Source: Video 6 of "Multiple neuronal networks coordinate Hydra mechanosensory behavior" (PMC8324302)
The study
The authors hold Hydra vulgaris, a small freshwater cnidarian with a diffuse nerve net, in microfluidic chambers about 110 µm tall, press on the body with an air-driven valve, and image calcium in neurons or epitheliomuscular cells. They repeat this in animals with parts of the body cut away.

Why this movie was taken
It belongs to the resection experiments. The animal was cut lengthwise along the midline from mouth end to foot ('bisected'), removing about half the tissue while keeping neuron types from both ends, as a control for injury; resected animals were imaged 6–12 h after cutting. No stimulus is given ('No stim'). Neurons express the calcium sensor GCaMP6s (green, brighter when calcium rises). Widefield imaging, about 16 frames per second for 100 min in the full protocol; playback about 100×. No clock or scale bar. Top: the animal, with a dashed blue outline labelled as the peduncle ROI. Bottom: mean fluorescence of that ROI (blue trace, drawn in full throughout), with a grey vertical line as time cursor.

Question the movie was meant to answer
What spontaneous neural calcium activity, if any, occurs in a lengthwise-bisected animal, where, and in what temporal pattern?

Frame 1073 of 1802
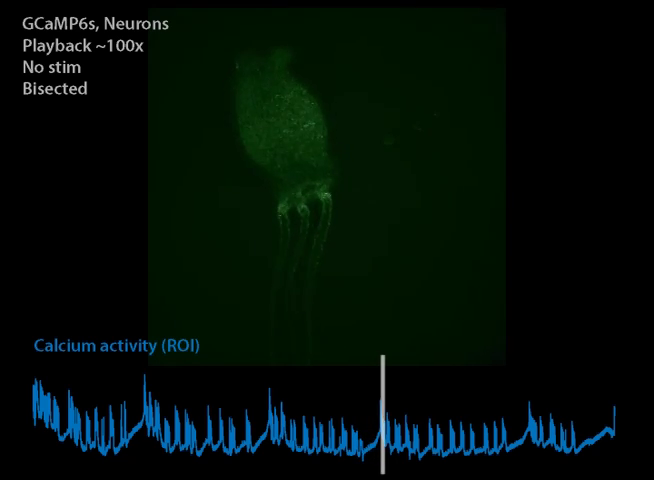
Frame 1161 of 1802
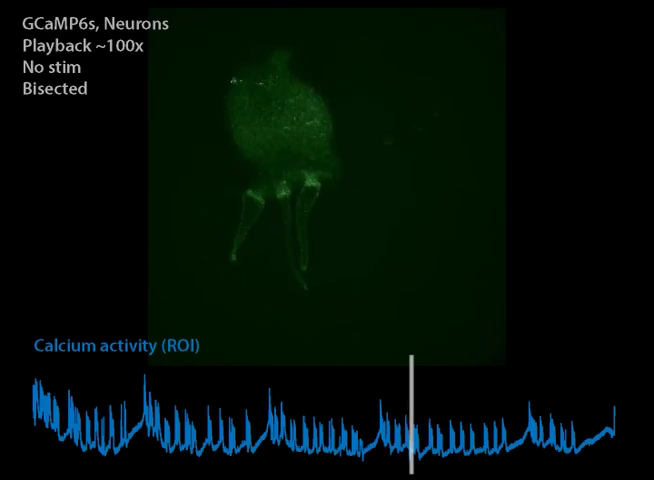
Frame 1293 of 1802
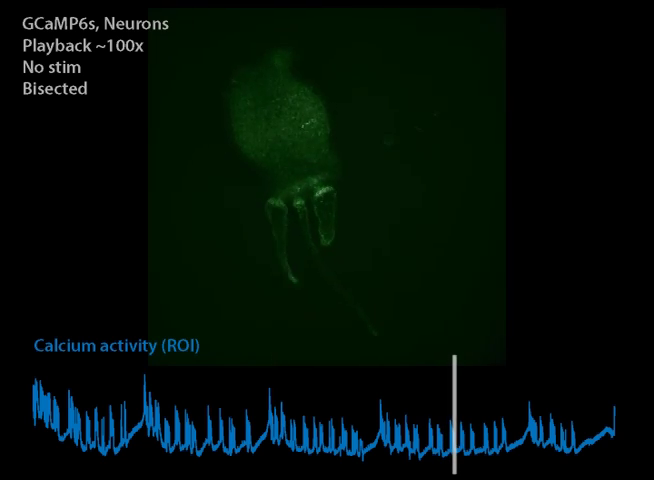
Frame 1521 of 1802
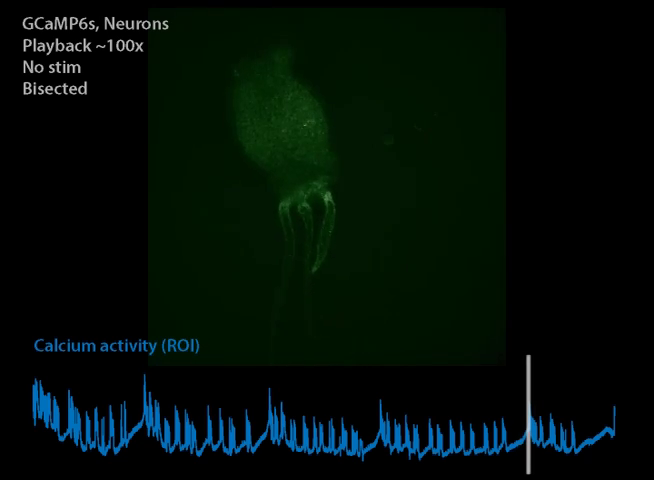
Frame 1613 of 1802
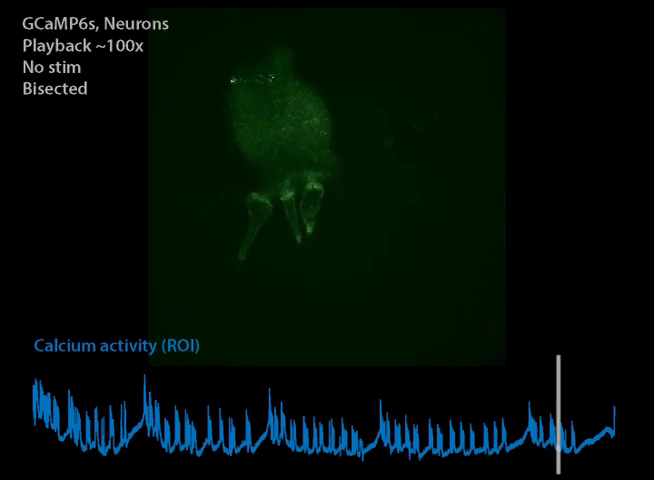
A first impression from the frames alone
One tentacle stays short and swollen for about 14 minutes while its neighbours keep cycling. Frames show this tentacle short and thick at 1286, 1293, 1338 and 1389, rounded almost into a ball with a bright rim and darker centre at 1441, and still short at 1492. Neighbouring tentacles shorten and re-extend around some seven peduncle bouts over the same period. A drive shared by all tentacles cannot explain this alone. Inference: a local neural or muscle state can hold one appendage contracted. Alternatives are a local injury response near the cut, fluid trapped in the lumen, contact with the chamber wall, or an end-on view of a curled tentacle. The background does not mention such a state.

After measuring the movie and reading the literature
One Hydra tentacle stays short while neighbours cycle
In one Hydra cut in half lengthwise, one of three tentacles stayed short and stubby for about 14 minutes while the other two kept extending, and then it recovered; similar stubby tentacles appear in two of five other movies, and what causes them was not measured.

Hydra tentacles are hollow tubes that shorten when their longitudinal muscle contracts (established knowledge). The tests that would name a cause here, muscle calcium, depth imaging and lumen flow in this tentacle, cannot be run on this movie. The shape change is shown; its mechanism is not.

In one bisected animal, 1 of 3 tentacles stayed short. Over frames 1265-1513 its median length was 52 px and never above 80, while its neighbours had medians of 110 and 112.5 px and reached 165-170. The run at or below 80 px lasted 33 samples, about 14.7 min, against 1.8 and 0.4 min. Lengths were read by eye every 8 frames because automatic tracing failed.

The tentacle was not frozen: it varied between 48 and 80 px, then dropped to a near-ball within 13 s at frame 1433. Onset was graded, with a club-shaped tip by 1201-1249. It re-extended over about 80 s, before the peduncle burst at 1541; this is one event. Added volume is unresolved: projected area is similar to the controls, but a cruder volume estimate is higher when the tentacle is short.

Independence from the neighbours is supported by absent length correlation (rho -0.06 and 0.07). The idea of a shared drive is weaker than first stated: length falls with recent peduncle brightness in one neighbour (rho -0.60) but not significantly in the other (-0.22, p 0.22). The short tentacle's base was only slightly brighter, which thickness could explain.

A similar shape appears in 2 of 5 other movies, judged by eye. In Video 7 (bisected, stimulated) one tentacle is a ball on a stalk for long periods and later looks detached. In Video 3 (intact, stimulated) a stubby tentacle appears repeatedly, but it lengthens at 1133 and its identity is uncertain. The other three gave no clear case.

My best guess is local, reversible contraction in a stressed preparation. The authors report dissociation, phototoxicity and easy damage in such animals. A local neural state, a pinched base trapping fluid, or adhesion remain possible. An end-on view is unlikely given the shallow chamber.

The source figures I viewed plot peduncle or whole-frame signals, not tentacles. Earlier work says Hydra tentacles move individually but could not score single tentacles, and shortened tentacles are a damage sign. What is left as new is one timed episode, of modest interest.

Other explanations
(a) Local neural state without damage, 20%. For: independence from neighbours, reversibility. Test made: T3 base brightness rose only slightly and is confounded, so no tentacle-specific neural event is shown. Not excluded.
(b) Pinched base trapping lumen fluid, 20%. For: T3 looks narrow-necked at 1441-1457, the Video 7 ball sits on a stalk, and volume estimates are higher when short (unreliable). Against: T3 still ranged over 48-80 px early on, and projected area is not clearly raised.
(c) Adhesion to the chamber, 10%. For: would stop extension. Against: T3 changes shape throughout. Not tested.
(d) End-on or curled view, 5%. Scale is about 9 um per pixel if the panel in Fig. 3-figure supplement 3d shows the full field (inference), so a 110 um chamber is about 12 px deep and hides about 2 px of a straight 32 px tentacle. No spiral seen; a flat coil is not fully excluded.
(e) Injury at the cut edge: included under stress. I did not locate T3 relative to the cut. The Video 3 case in an intact animal speaks against the cut as sole cause, but weakly, since identity there is uncertain.
(f) Splice or repeated-frame artefact: no sign.

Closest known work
Nearest opened: PMC5922975 (passages), Han et al. Hydra behaviour. It states that Hydra shows individual tentacle movement and contractions in different body regions, lists tentacle swaying, says most annotated behaviours last under 10 s, and says its method could not capture single-tentacle behaviour. Same: tentacles can act individually. Left as new: a timed, roughly 14 min short episode of one tentacle with its two neighbours as controls.
PMC4179610 (opened, a check, passages): silica nanoparticles on Hydra; score table with shortened, short rigid, then crushed tentacles. Same: shortening as a damage sign. Differs: chemical exposure, whole-animal score, no single-tentacle time course.
PMC11643480 (not opened, abstract): tentacle retraction or loss as toxicity signs.
PMC8324302 (source, opened): tentacle pulses.
'Clubbed tentacles' as a standard toxicity score is from memory, not checked.

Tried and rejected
Automatic geodesic tracing gave wrong T3 lengths at crossings; threshold segmentation caught only the bright base or merged with the head. Both dropped for manual readings. Solid-of-revolution volumes are reported but not relied on. Base brightness as a sign of a tentacle-specific neural event: small rise, confounded by thickness, inconclusive. The idea that both neighbours clearly follow peduncle bouts: significant for T2, not for T1. A continuous 13 min ball in Video 3, claimed in my first draft, was withdrawn after closer frames showed an elongated club at 1133.

